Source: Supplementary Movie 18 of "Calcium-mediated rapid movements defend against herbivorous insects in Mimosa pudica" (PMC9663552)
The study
The authors work on Mimosa pudica, the sensitive plant, whose leaves move within seconds of touch or wounding. They image cytosolic calcium, record electrical signals and run insect feeding assays to ask how the movements are controlled and what they are for.

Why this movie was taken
Other movies use tweezers or scissors; here a live grasshopper (Acrida cinerea) feeds on the leaf. The plant is transgenic and expresses the calcium sensor GCaMP6f (brighter when cytosolic calcium rises), with no drug treatment mentioned. The leaf was floated on the stage of a fluorescence microscope. Single panel, shown in false colour, apparently dark purple (low) through red to yellow-white (high). The grasshopper is naturally fluorescent, so its own brightness does not report plant calcium. A white arrow marks the feeding site. The tertiary pulvinus is the motor organ at the base of each leaflet; leaflets sit in pairs along a rachilla. The printed clock runs from 0.0 to 45.1 s over 261 frames (about 0.17 s apart on average). No scale bar is visible in the first and last frames.

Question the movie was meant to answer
What happens to calcium signal and leaflet position, if anything, while an insect feeds, where and when, and what does the insect do?

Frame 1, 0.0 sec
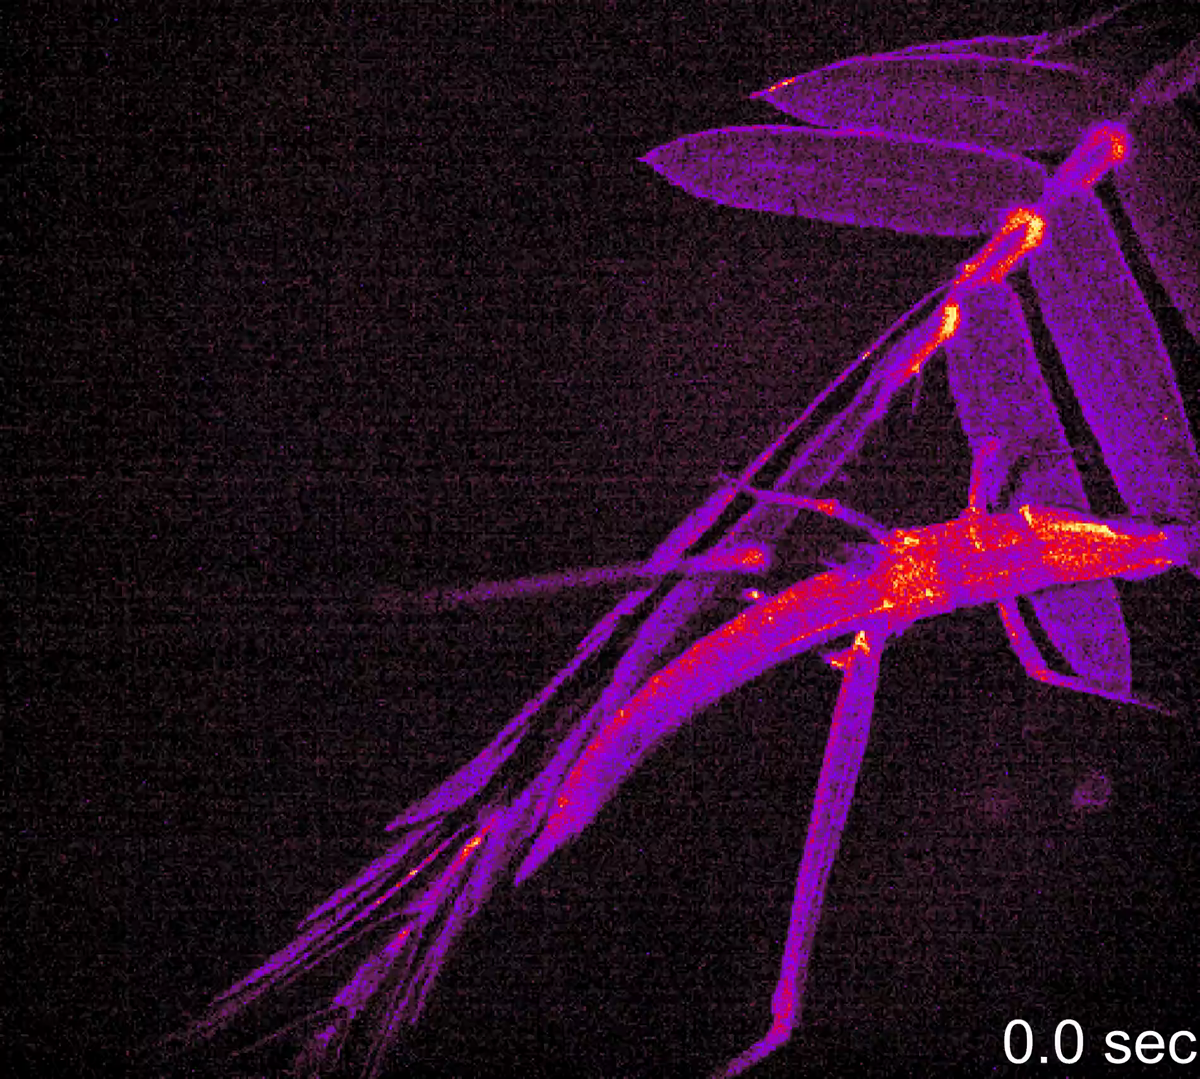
The system is a Mimosa leaf being tested by a live herbivore. Paired leaflets sit along a rachilla, and each is hinged by a tertiary pulvinus. From other work, touch or wounding triggers electrical signals and a rise in cytosolic calcium; motor cells on one side of the pulvinus then lose ions and water (PMC7284940), and their drop in turgor swings the leaflet upward and toward the rachilla tip. GCaMP6f lets us ask whether feeding launches a calcium signal, how far it travels, and whether it reaches each pulvinus before that leaflet moves.

The leaf is in a mixed state. Toward the rachilla base the leaflets remain spread, with dim, even blades, while those nearer the tip are already folded flat and point that way. Another movie of this study ends with what looks like the same leaf in the same posture, after the grasshopper fed nearer the tip and closures ran pair by pair toward the base. The fold seen here is therefore probably left from that earlier bout, which stopped short of the basal leaflets. The outermost spread leaflet, the one the insect straddles, already faces a folded partner. Sensor signal is strongest at the leaflet bases, open ones included; leaflets in that other movie glow the same way before they respond, so most of it is probably a resting level.

The grasshopper has its head beyond the straddled leaflet, and its glow is its own. No bite or feeding arrow is visible yet.

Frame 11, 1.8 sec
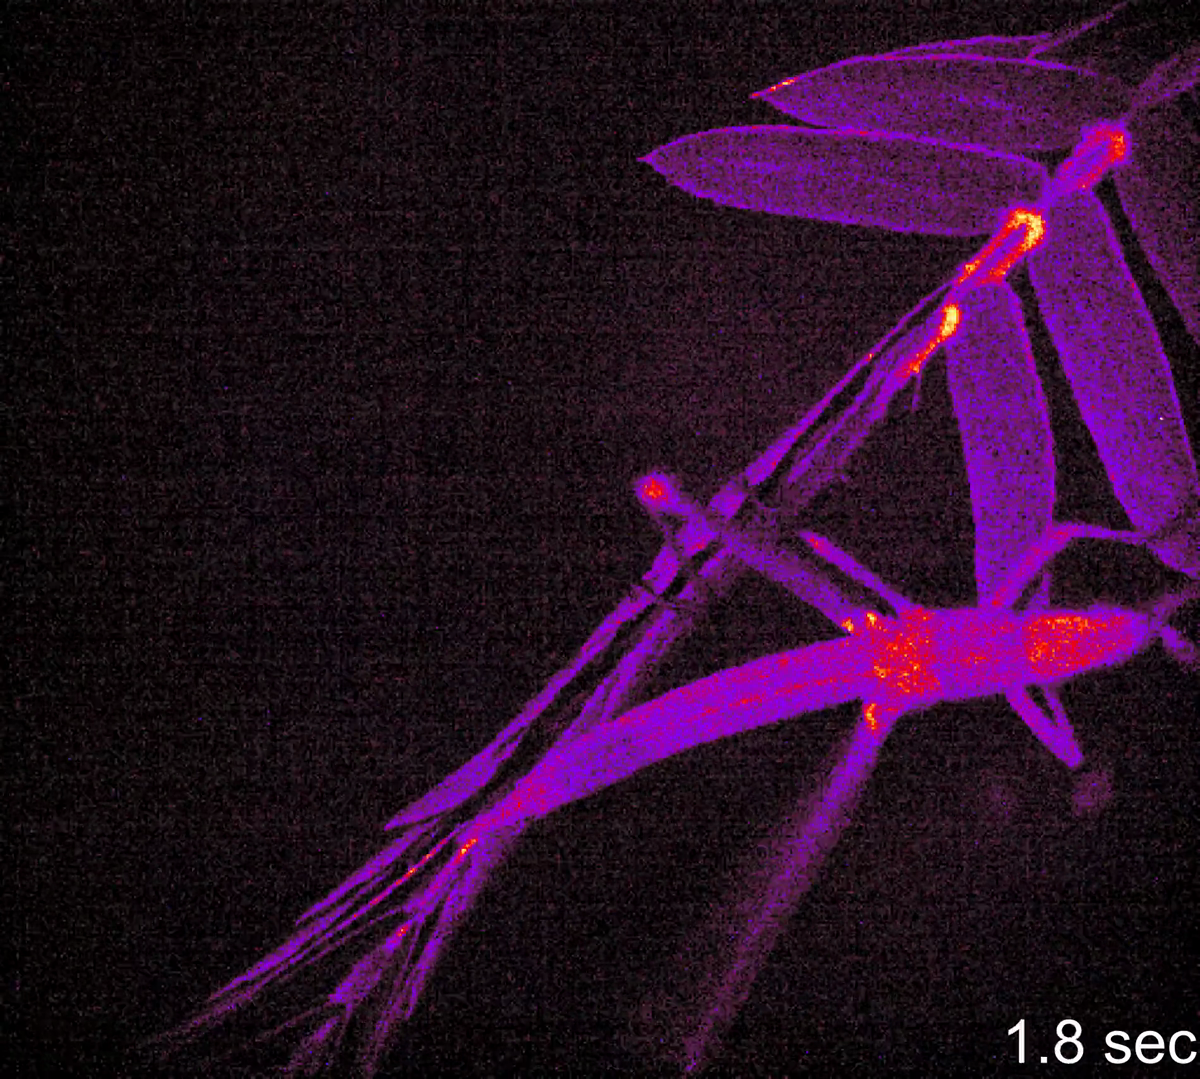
The grasshopper is repositioning, and the plant shows no calcium response to this contact. The insect swings its body away from the open leaflets, steps a hind leg across the folded part of the rachilla and draws its forelegs in. Its head stays beyond the leaflet it straddles, with no bite visible.

The straddled leaflet swings a little toward the rachilla tip, mostly after 1.4 s, but the signal at the leaflet bases stays steady and no wave runs along the blade or rachilla. Its neighbours keep their posture. The simplest reading is that the insect's legs dragged or bent this blade. A pulvinar response remains possible if its calcium rise was hidden or too small to see.

Steady signal at the bases over nearly 2 s favours resting calcium or dense sensor-expressing tissue over a fast transient, though a slowly decaying earlier response still fits. The folded leaflets have little further closing to do, so their silence under the leg says little about touch sensitivity.

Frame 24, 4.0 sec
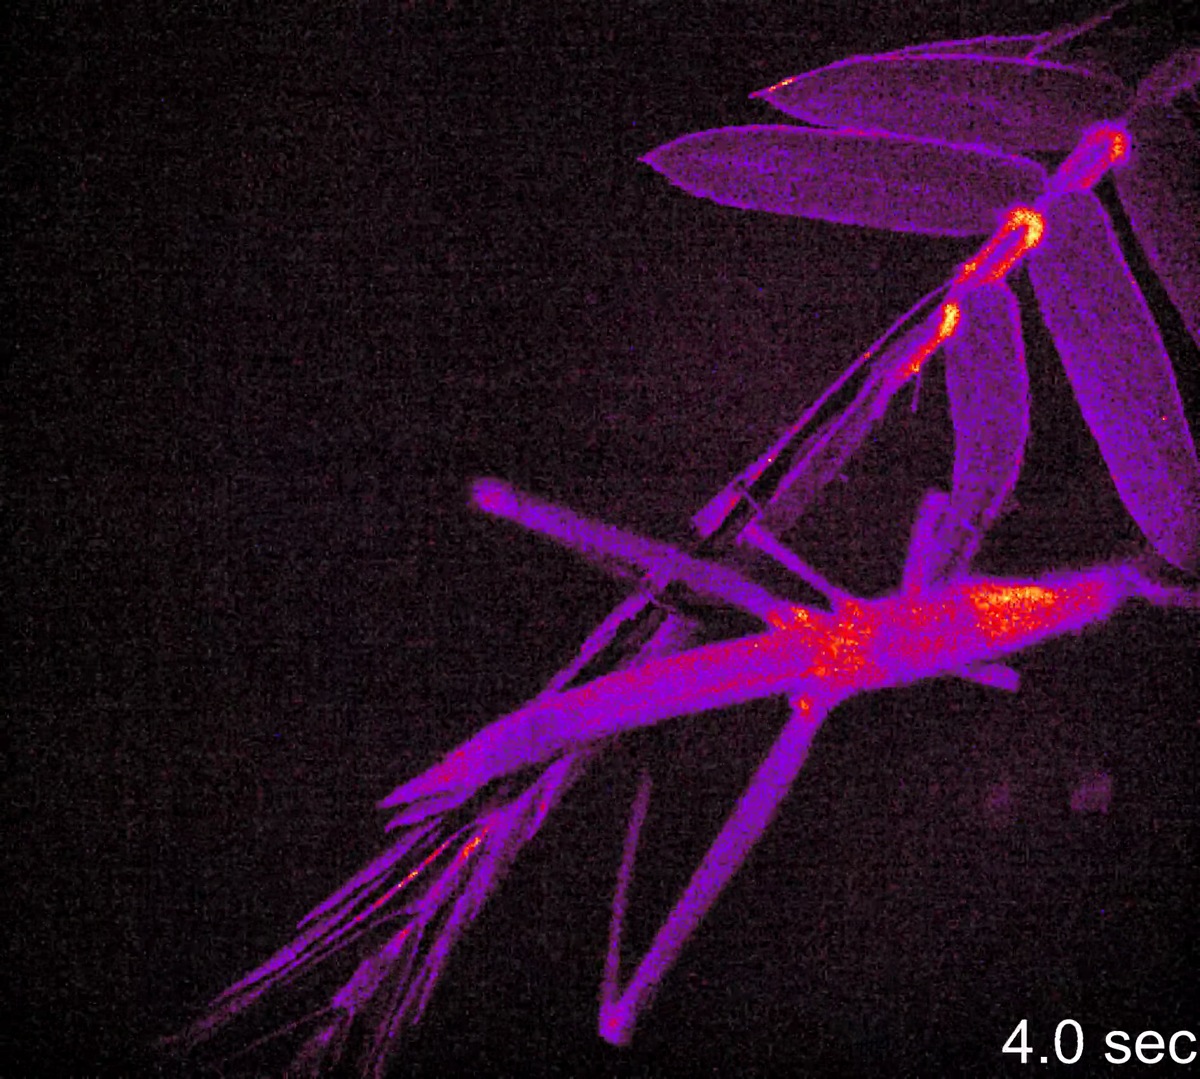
The grasshopper is backing up and taking hold of the leaf, and the plant still shows no calcium response. The insect releases the tip of the neighbouring open leaflet, folds a hind leg beneath itself, and then shifts its body backward in steps after about 2.8 s. One leg reaches the folded leaflets along the rachilla, while another lies along the straddled leaflet. The head draws back toward that blade, but no bite is visible.

The straddled leaflet now curves along its length: its outer half is pulled toward the rachilla tip while its base hardly turns. A turgor change in the tertiary pulvinus would swing the whole blade about its hinge, so this bend strengthens the case for the insect dragging it. GCaMP6f signal at the leaflet bases stays steady, and the other open leaflets hold their posture. Gripping and bending at this strength have therefore not launched a detectable signal, although a small local rise under the insect would be hidden.

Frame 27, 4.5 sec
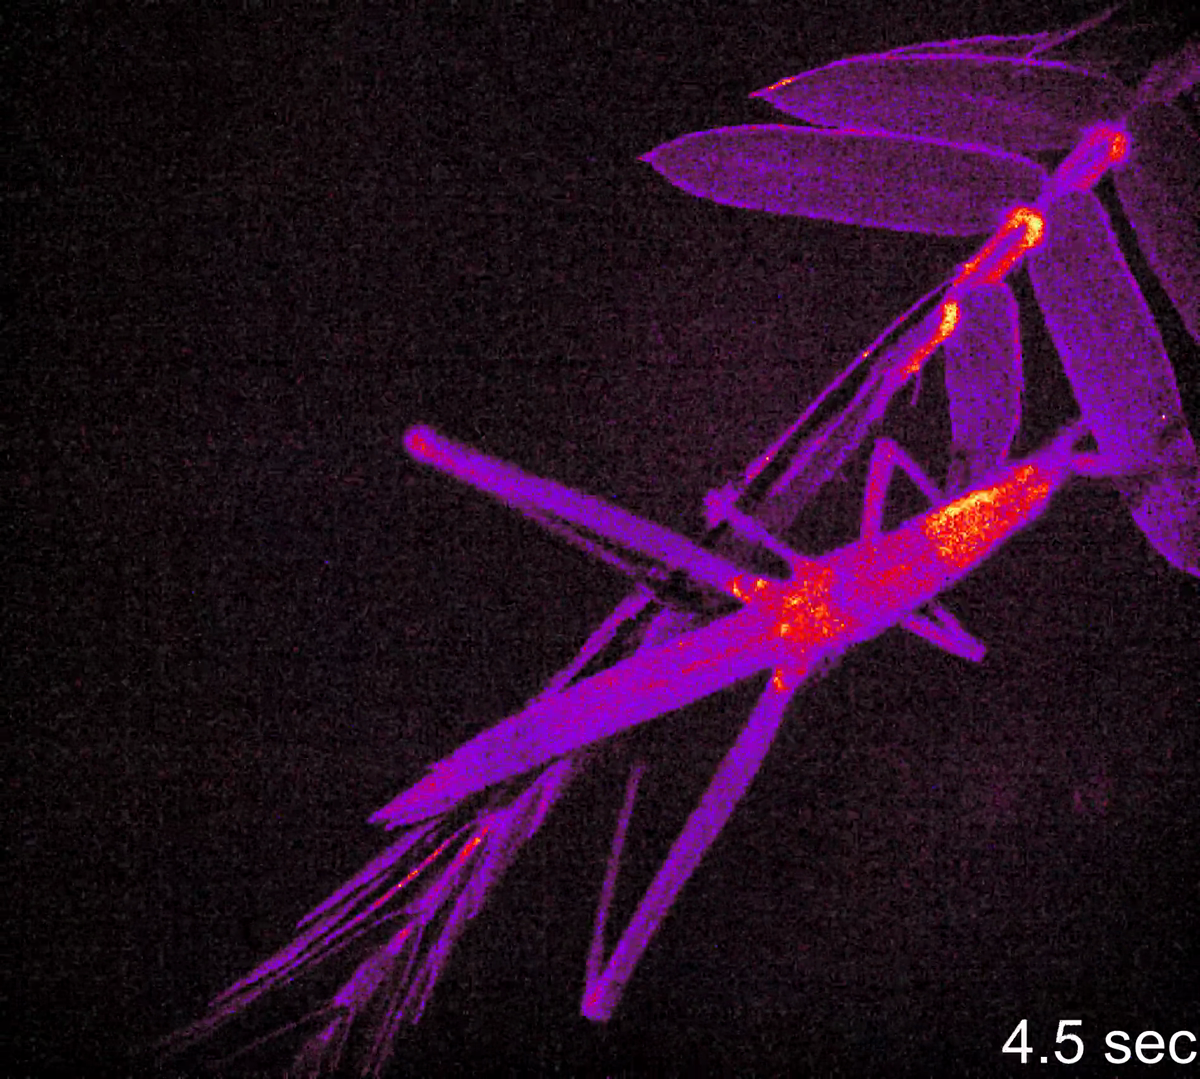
The grasshopper turns its head and thorax back toward the open leaflets, probably bringing its mouthparts within reach of a blade, and the plant still shows no detectable calcium response. Most of the swing is over by 4.3 s, after which the insect nearly holds still. One middle leg keeps its hold beside the folded leaflets, so the body pivots around an anchored stance rather than walking off. The head now covers the outer half of the straddled leaflet, and a slender appendage, a foreleg or antenna, lies across the neighbouring open leaflet.

That neighbour's outer part shifts slightly where it is touched, while its base stays put, which fits pushing or pulling better than a turn at the tertiary pulvinus. GCaMP6f signal at the leaflet bases is unchanged, and the remaining open leaflets stay spread. The extra brightness at the contact follows the insect's own appendage, so it cannot be read as leaf calcium. The covered blade could hide a first bite, but nothing shows feeding yet.

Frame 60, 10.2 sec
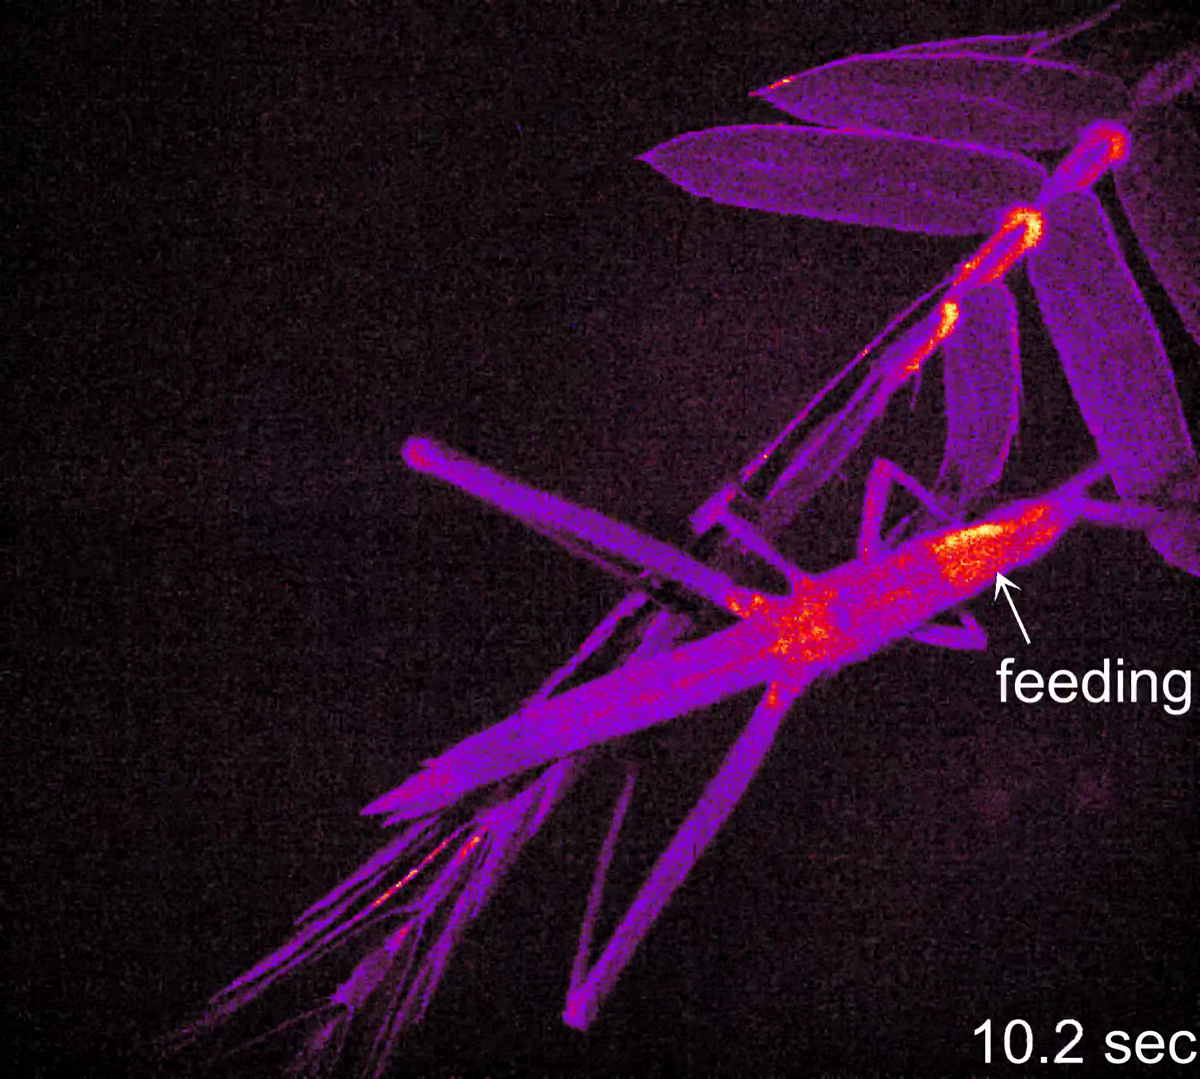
The grasshopper has begun to eat, according to the authors' feeding label, which appears between 5.6 and 6.4 s. Roughly four seconds of feeding have not yet launched a detectable calcium signal. The insect holds its stance with only small body shifts and keeps its head over the outer half of the straddled leaflet, so the mandibles and the cut edge are hidden. Its slender head appendages, now looking more like antennae than forelegs, still lie over the neighbouring leaflet.

The eaten leaflet curves slightly more toward the rachilla tip near the head while its base stays put, which fits tugging rather than pulvinar closure. GCaMP6f signal along the exposed blade and at the leaflet bases stays steady, and the other open leaflets remain spread. The early bites may be damaging only marginal tissue, without yet reaching a vein. In other work, wound signals travel fast along vascular tissue. A local rise under the head remains possible, but it has not spread to a pulvinus.

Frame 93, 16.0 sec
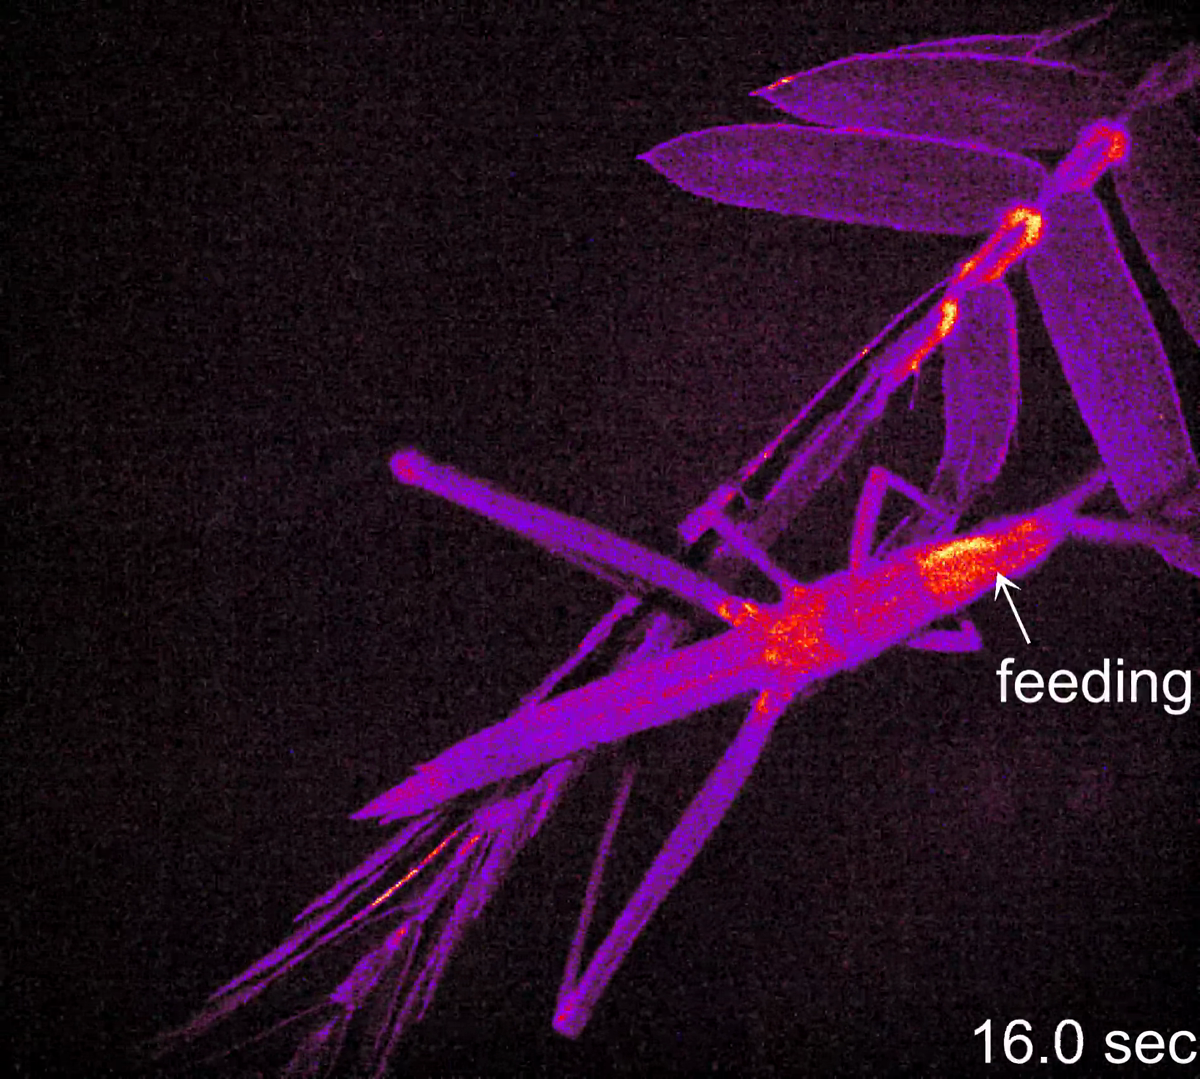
The plant still shows no detectable response after about ten seconds of labelled feeding, while the grasshopper keeps its foothold and continues at the same leaflet. Its body rocks slightly back and forth and ends a little farther back. Grasshoppers commonly chew by drawing the head backward along a leaf edge, so this probably reflects biting and tugging, though the mouthparts and any missing tissue remain hidden.

GCaMP6f signal stays level along the exposed part of the eaten leaflet and at the leaflet bases. The eaten leaflet keeps its bend near the head without turning at its tertiary pulvinus, and the other open leaflets remain spread. A wave spreading at the speeds known from wounded Mimosa should have covered this short distance by now. Feeding has therefore probably not yet triggered a propagating signal, perhaps because the damage has not reached a major vein. A confined rise under the head remains possible.

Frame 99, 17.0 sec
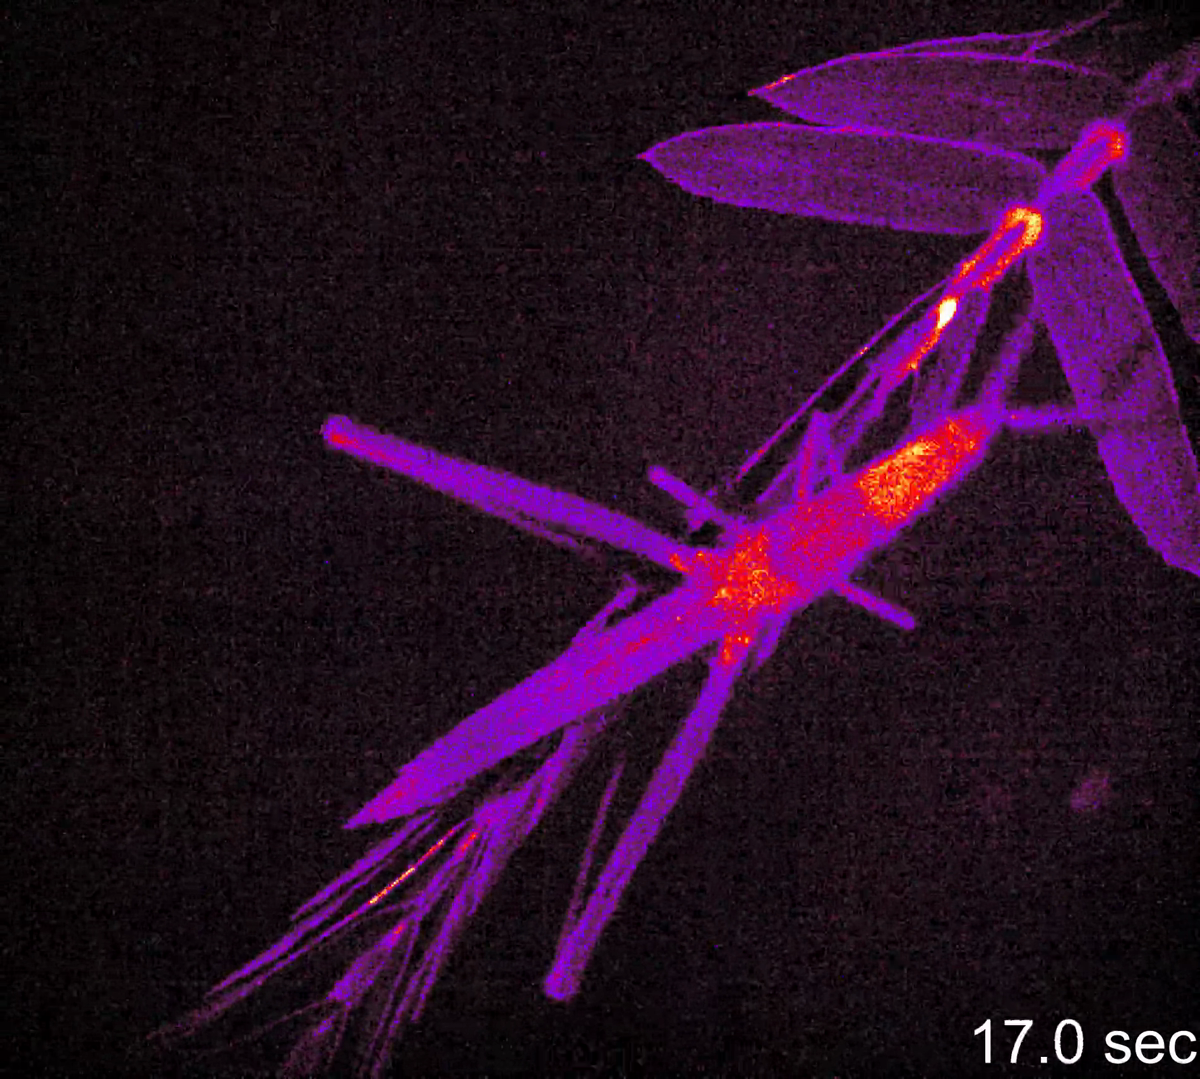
Feeding has now triggered the eaten leaflet's own motor organ, about ten seconds after the feeding label appeared. GCaMP6f at its tertiary pulvinus jumps between 16.1 and 16.3 s, far above the steady glow there, so that glow was not a full response. The blade begins to shift by about 16.5 s, swings quickly toward the rachilla tip from 16.6 s and is turned edge-on by 17.0 s. Calcium leads movement by about 0.2 s, the order expected if it helps trigger ion and water loss from the motor cells. The swing starts before the insect's lunge at about 16.8 s, so this looks like true pulvinar closure, though the insect may add some pull.

No wave is visible along the exposed blade, so the message from the bite was probably electrical, or a calcium wave too fast or faint to catch. The other open leaflets show no clear rise and stay spread. As the blade swings, the grasshopper's foreparts jerk toward the rachilla and the feeding label disappears, so the movement has probably dislodged or startled it.

